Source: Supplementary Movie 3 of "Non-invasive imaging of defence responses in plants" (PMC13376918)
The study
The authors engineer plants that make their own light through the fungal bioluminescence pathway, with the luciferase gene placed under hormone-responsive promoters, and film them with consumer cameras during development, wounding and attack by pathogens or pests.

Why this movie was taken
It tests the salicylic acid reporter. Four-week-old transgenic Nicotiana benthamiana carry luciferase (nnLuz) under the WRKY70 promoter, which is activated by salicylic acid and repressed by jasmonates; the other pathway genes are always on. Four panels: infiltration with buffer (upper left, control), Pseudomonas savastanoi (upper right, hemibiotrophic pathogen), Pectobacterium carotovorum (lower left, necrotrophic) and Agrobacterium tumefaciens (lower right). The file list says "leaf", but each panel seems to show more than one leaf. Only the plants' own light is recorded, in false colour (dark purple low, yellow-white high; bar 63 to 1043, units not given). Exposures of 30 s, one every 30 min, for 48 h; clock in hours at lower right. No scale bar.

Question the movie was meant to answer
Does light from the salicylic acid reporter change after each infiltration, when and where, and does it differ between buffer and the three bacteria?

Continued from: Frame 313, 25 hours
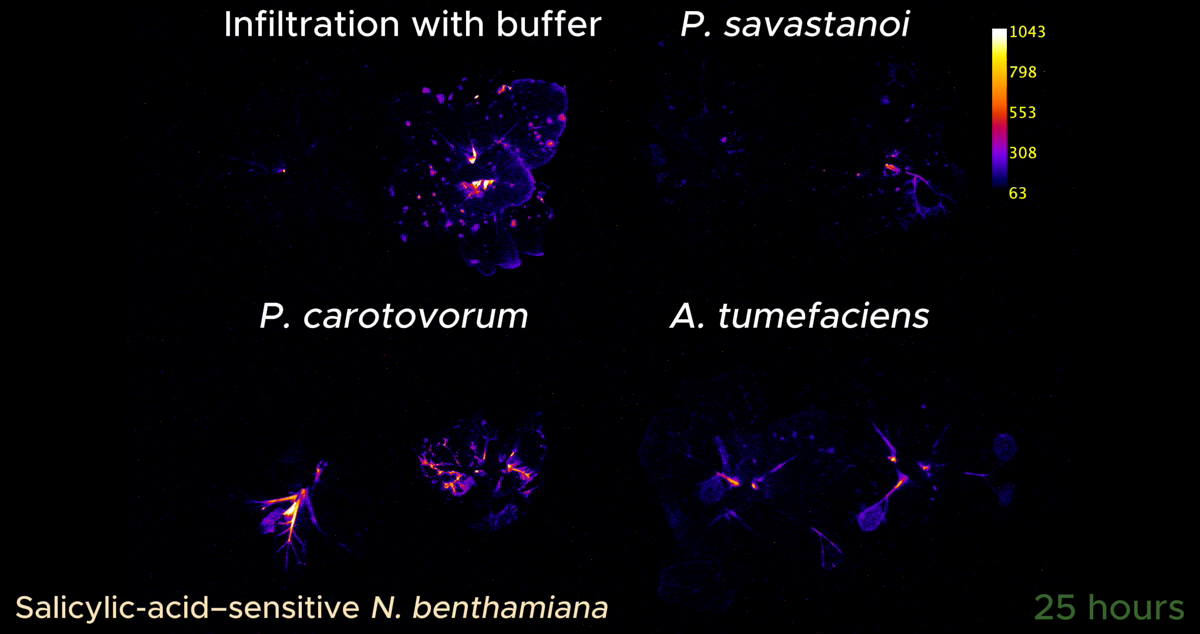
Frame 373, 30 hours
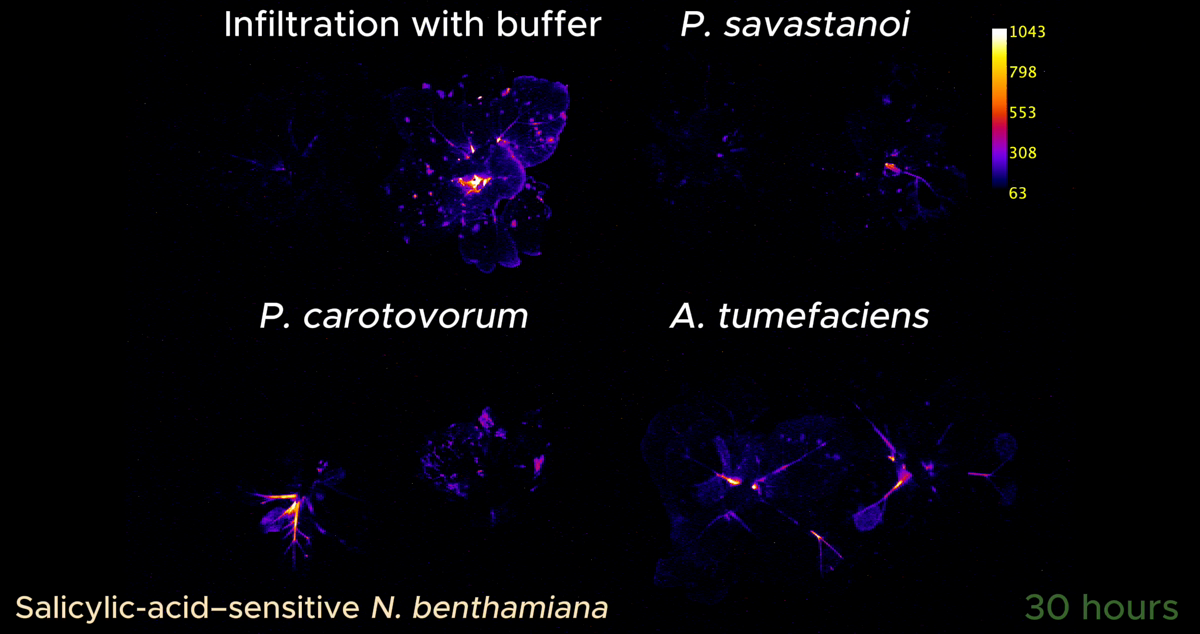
The P. carotovorum plant that once lit several leaves is now losing even its shoot-centre glow. Its vein fragments fade steadily, while two small tissue patches near the leaf edges brighten late, perhaps as islands of living, responding cells. Loss of baseline light as well as induced light favours failing tissue over jasmonate repression alone, without proving it. The toppled neighbour never rights itself, which supports collapse over a daily leaf movement. Its stalk dims while the petioles beyond stay bright, so that shoot tissue still has luciferase, substrate and oxygen.

In A. tumefaciens plants, light shifts from the infiltrated zones into veins. The discs dim further as petioles and main veins brighten, and a forked vein near a leaf edge gradually relights. Vascular defence signalling or substrate transport could both cause this.

Buffer leaves also gain light in veins and margins as many foci dim, so vein brightening alone is not specific to bacteria. The P. savastanoi fringe nearly vanishes, leaving a weak vein.

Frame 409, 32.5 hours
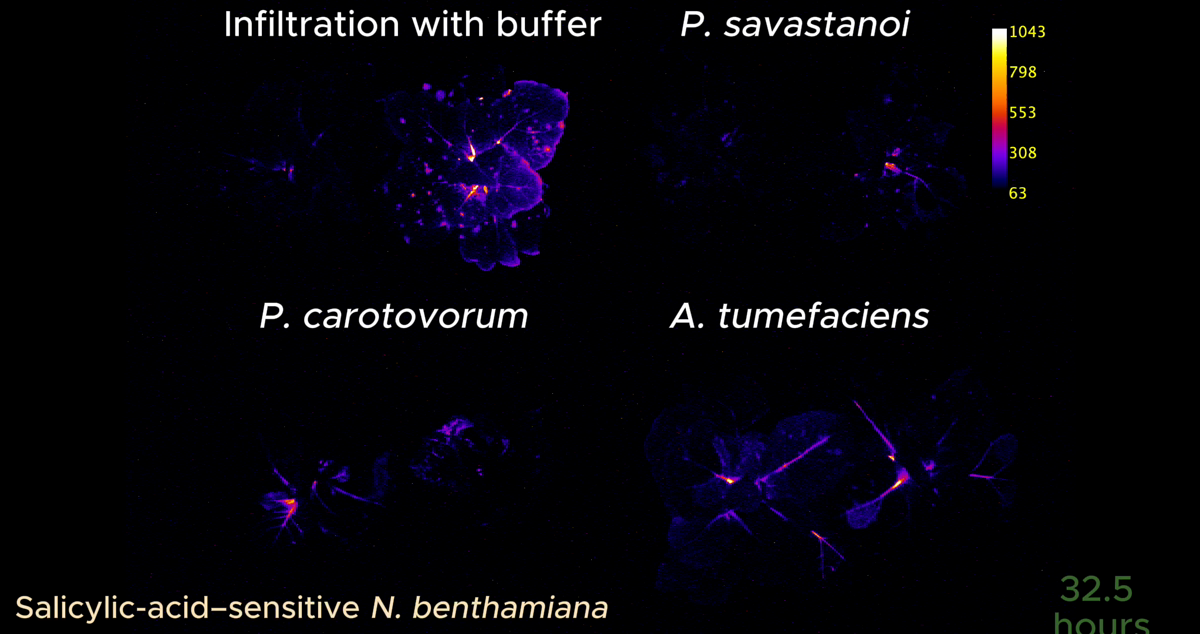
With P. carotovorum, the toppled shoot is now losing the light it had kept. One bright petiole swings through a wide angle as it dims, and the petiole beside it then fades from saturation to a short, weaker stub. Continued collapse or wilting is likely, with falling luciferase, substrate or oxygen, though turning petioles could also hide some light. On the plant's other side, a vein and a leaf margin gain a faint glow, so some tissue there is still active. In its neighbour, the two edge patches suggested as responding islands fade, one almost completely; a weak mottled area beside the other brightens, so neither was a lasting response.

Buffer and A. tumefaciens plants brighten together to a peak near 32 to 33 hours and then ease back. A shared influence, such as a daily rhythm or recording conditions, fits this better than a response to bacteria. Beyond that pulse, two blades of one buffer plant keep a lasting diffuse gain, while its saturated shoot-centre patch dims in one rather quick step, perhaps partly because a leaf moved over it. With A. tumefaciens, one midrib and the faint blades around it brighten as a disc weakens and the forked vein dims. P. savastanoi leaves stay near background apart from a small shoot centre and vein, with no renewed induction.

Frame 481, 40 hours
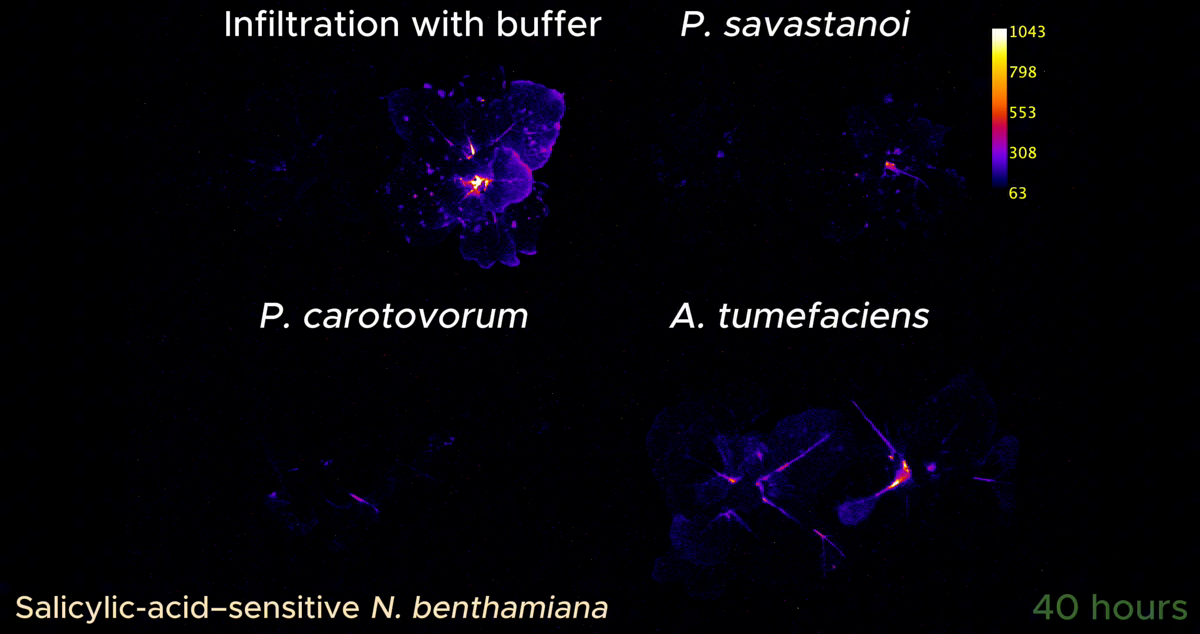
With P. carotovorum, both plants are now going almost dark. In the toppled one, shoot tissue that stayed bright after the collapse fades steadily, while a single vein brightens until about 35 hours and then shrinks to a short segment. The neighbour's mottled edge patch tightens and brightens over the same hours, then breaks up and nearly vanishes. These look like last islands of working tissue failing in turn. Loss of both baseline and induced light fits rotting, dying cells better than promoter repression, though lost substrate or oxygen could do the same.

The more active buffer plant argues against a recording-wide decline: its blades keep glowing and its shoot centre returns to saturation, so the earlier dimming there was reversible, perhaps from leaf movement.

In A. tumefaciens plants, the vein linking one shoot to the forked vein brightens, as does the neighbouring shoot's junction, so their vascular tissue stays active. P. savastanoi plants show no renewed zones. Faint foci remain, and one shoot centre and a short vein beside it keep glowing, so that shoot is still working.

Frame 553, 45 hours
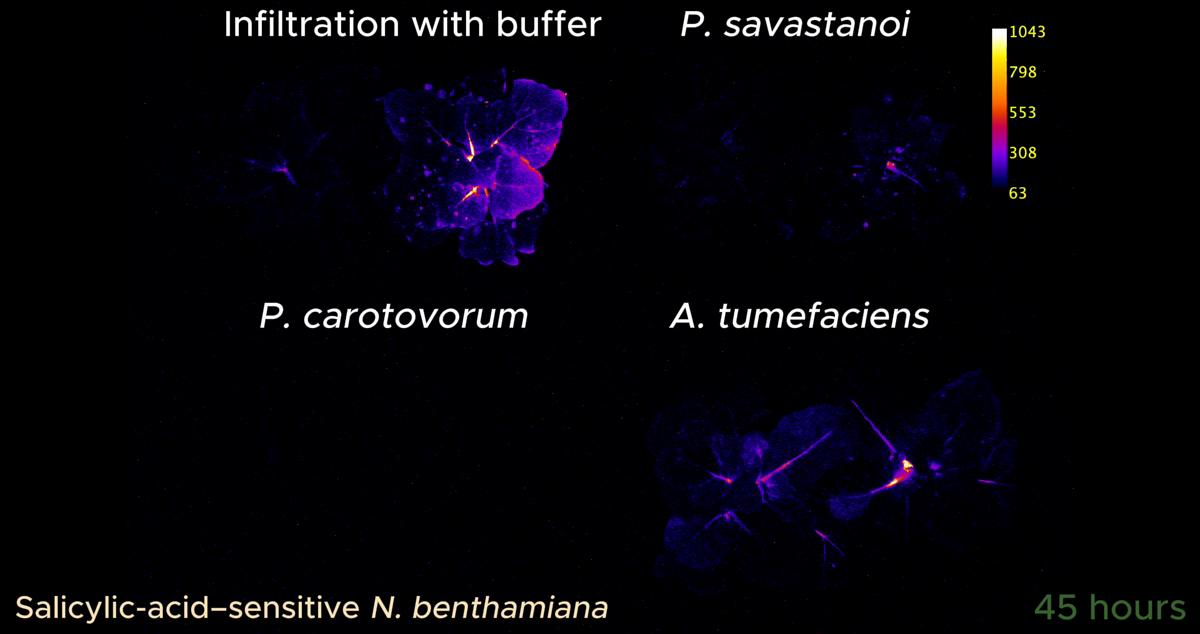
With P. carotovorum, the last working tissue is now going out. The toppled plant's remaining vein shrinks to a point and disappears by about 42.5 hours, and both plants then fall to background. Because even baseline light is lost, while other plants keep glowing, widespread tissue death by soft rot is the likeliest reading. Dark tissue still cannot separate death from lost oxygen or substrate.

Buffer plants instead gain light. In the active plant, two blades brighten steadily with their veins and margins, while the dimmer plant's shoot centre and nearby veins emerge from near darkness. The active plant's saturated shoot centre shrinks late, perhaps partly hidden as leaves move. The A. tumefaciens plants rise with them, one by about half, to a peak near 44 to 45 hours, about 12 hours after the previous shared pulse. A rhythm or recording condition common to these panels is therefore likely, and this gain cannot be credited to bacteria.

Among the A. tumefaciens plants, one shoot junction brightens to saturation, but the vein linking the other shoot to the fork largely fades, so that vascular rise was transient. P. savastanoi plants keep a small glowing centre and vein, without renewed zones.

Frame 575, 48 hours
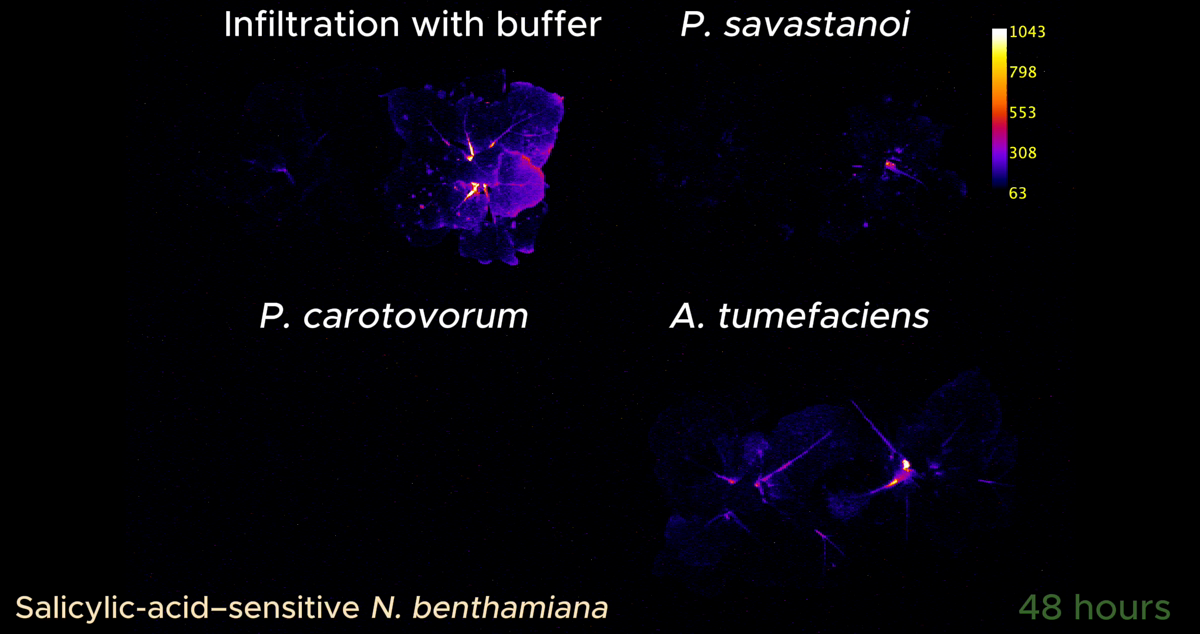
The plants have largely settled into their late states. With P. carotovorum, no tissue regains light, so the loss is sustained and still fits widespread soft-rot death better than temporary promoter repression. The active buffer plant keeps its blades, margins and petiole bases glowing, but their rise levels off and the upper blade dims slightly. Its dimmer neighbour loses some of its recent gain, and A. tumefaciens veins and discs fade too while one shoot junction stays saturated. Because these plants wane together, as they rose, the cause is probably shared rather than bacterial. P. savastanoi leaves form no new zones, and only short vein segments near one shoot centre gain faint light.

Over 48 hours, P. savastanoi triggered early local patches, A. tumefaciens later filled zones, and P. carotovorum a vein-led response in one plant before both went dark. Buffer formed no such zones. Constitutive luciferase in sister plants shows neither the early surge of the P. savastanoi patches nor the late surge of the A. tumefaciens discs, so both probably reflect WRKY70 induction. With about two plants per treatment, these patterns suggest distinct salicylic acid responses rather than measure them.

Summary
These N. benthamiana glow when nnLuz, driven by the salicylic acid-responsive WRKY70 promoter, oxidises a fungal luciferin that the plants make themselves. The light therefore reports promoter activity, but also substrate, oxygen and cell survival. At 0 hours, shoot centres and scattered leaf foci glowed in all treatments. P. savastanoi leaves lit in rounded patches between about 3 and 4 hours. These became rings around dim cores by 10 hours, with a branched fringe and bright vein in one leaf, then subsided. A. tumefaciens leaves responded later: patches appeared by 10 hours, became filled discs by about 13–17.5 hours, then faded as some veins brightened. With P. carotovorum, infiltrated leaves of one plant lost light and folded at about 8–15 hours, while its younger tissue lit along veins and then blades at about 12.5–19 hours, a pattern lost by 22.5 hours. Its neighbour toppled near 25.5 hours, and both were dark soon after 42.5 hours, probably from soft rot. Buffer plants formed no zones, but one brightened across its blades after about 30 hours. Buffer and A. tumefaciens plants also brightened together near 32 and 45 hours, a shared rhythm rather than a bacterial response.

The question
The movie answers partly. Light changed after every infiltration, buffer included, but the patterns differed. P. savastanoi gave early local patches and then rings (5–10 hours), A. tumefaciens later filled discs (17.5 hours), and P. carotovorum a vein-led flare in one plant (17.5 hours) before lasting darkness in both (48 hours). Buffer leaves lacked comparable zones in all these frames. The paper's companion movie with constitutive luciferase helps to read them. There, P. savastanoi zones brightened only mildly before going dark at about 7–9 hours, and A. tumefaciens zones stayed lit without a late surge, so the early patches and late discs here probably reflect promoter induction, and the dark cores cannot be promoter repression alone. P. carotovorum leaves also went dark and collapsed there, so the final darkness is not specific to this reporter. All constitutive plants, buffer included, dimmed to about a quarter by 30 hours, so part of the later fading may be shared. Size is less certain: there seem to be about two plants per treatment, baselines differ (0 hours), and the companion plants were recorded separately.

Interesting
1. P. savastanoi zones kept a bright rim around a core that dimmed within about four hours of lighting up. The core also goes dark with constitutive luciferase, so its cells are probably dying or starved of substrate or oxygen while border cells keep signalling. The pattern is clear, the death not shown. Death stains and a type III secretion mutant would test this.

2. The P. carotovorum flare followed veins and preceded loss of all light. In the paper's jasmonate reporter plants, light rose about fourfold in this treatment between about 12 and 18 hours, so both hormone reporters rose at similar times, although jasmonate should repress WRKY70. In N. benthamiana infiltrated with another soft-rot bacterium, salicylic and jasmonic acid both increased (PMC4705309). Bacteria or a signal may travel in the vasculature, but substrate release from failing tissue is not excluded, because some young leaves of constitutive plants also brightened then. The sequence is clear in one plant only; my confidence in the mechanism is low. Fluorescent bacteria, mutants lacking pectin-degrading enzymes, and hormone measurements in successive vein segments could separate these ideas.

3. One buffer plant's blades and margins brightened after about 30 hours without bacteria. Constitutive buffer plants dimmed over this period, so rising substrate alone is unlikely. An uninfiltrated WRKY70 plant in the paper brightened its veins and blades with age, and a needle-wounded leaf lit its midrib and margin after about 50 hours, so leaf ageing or a delayed wound effect is plausible. I am confident it happened, but not why. Uninfiltrated plants filmed alongside and WRKY70 transcript measurements would help.

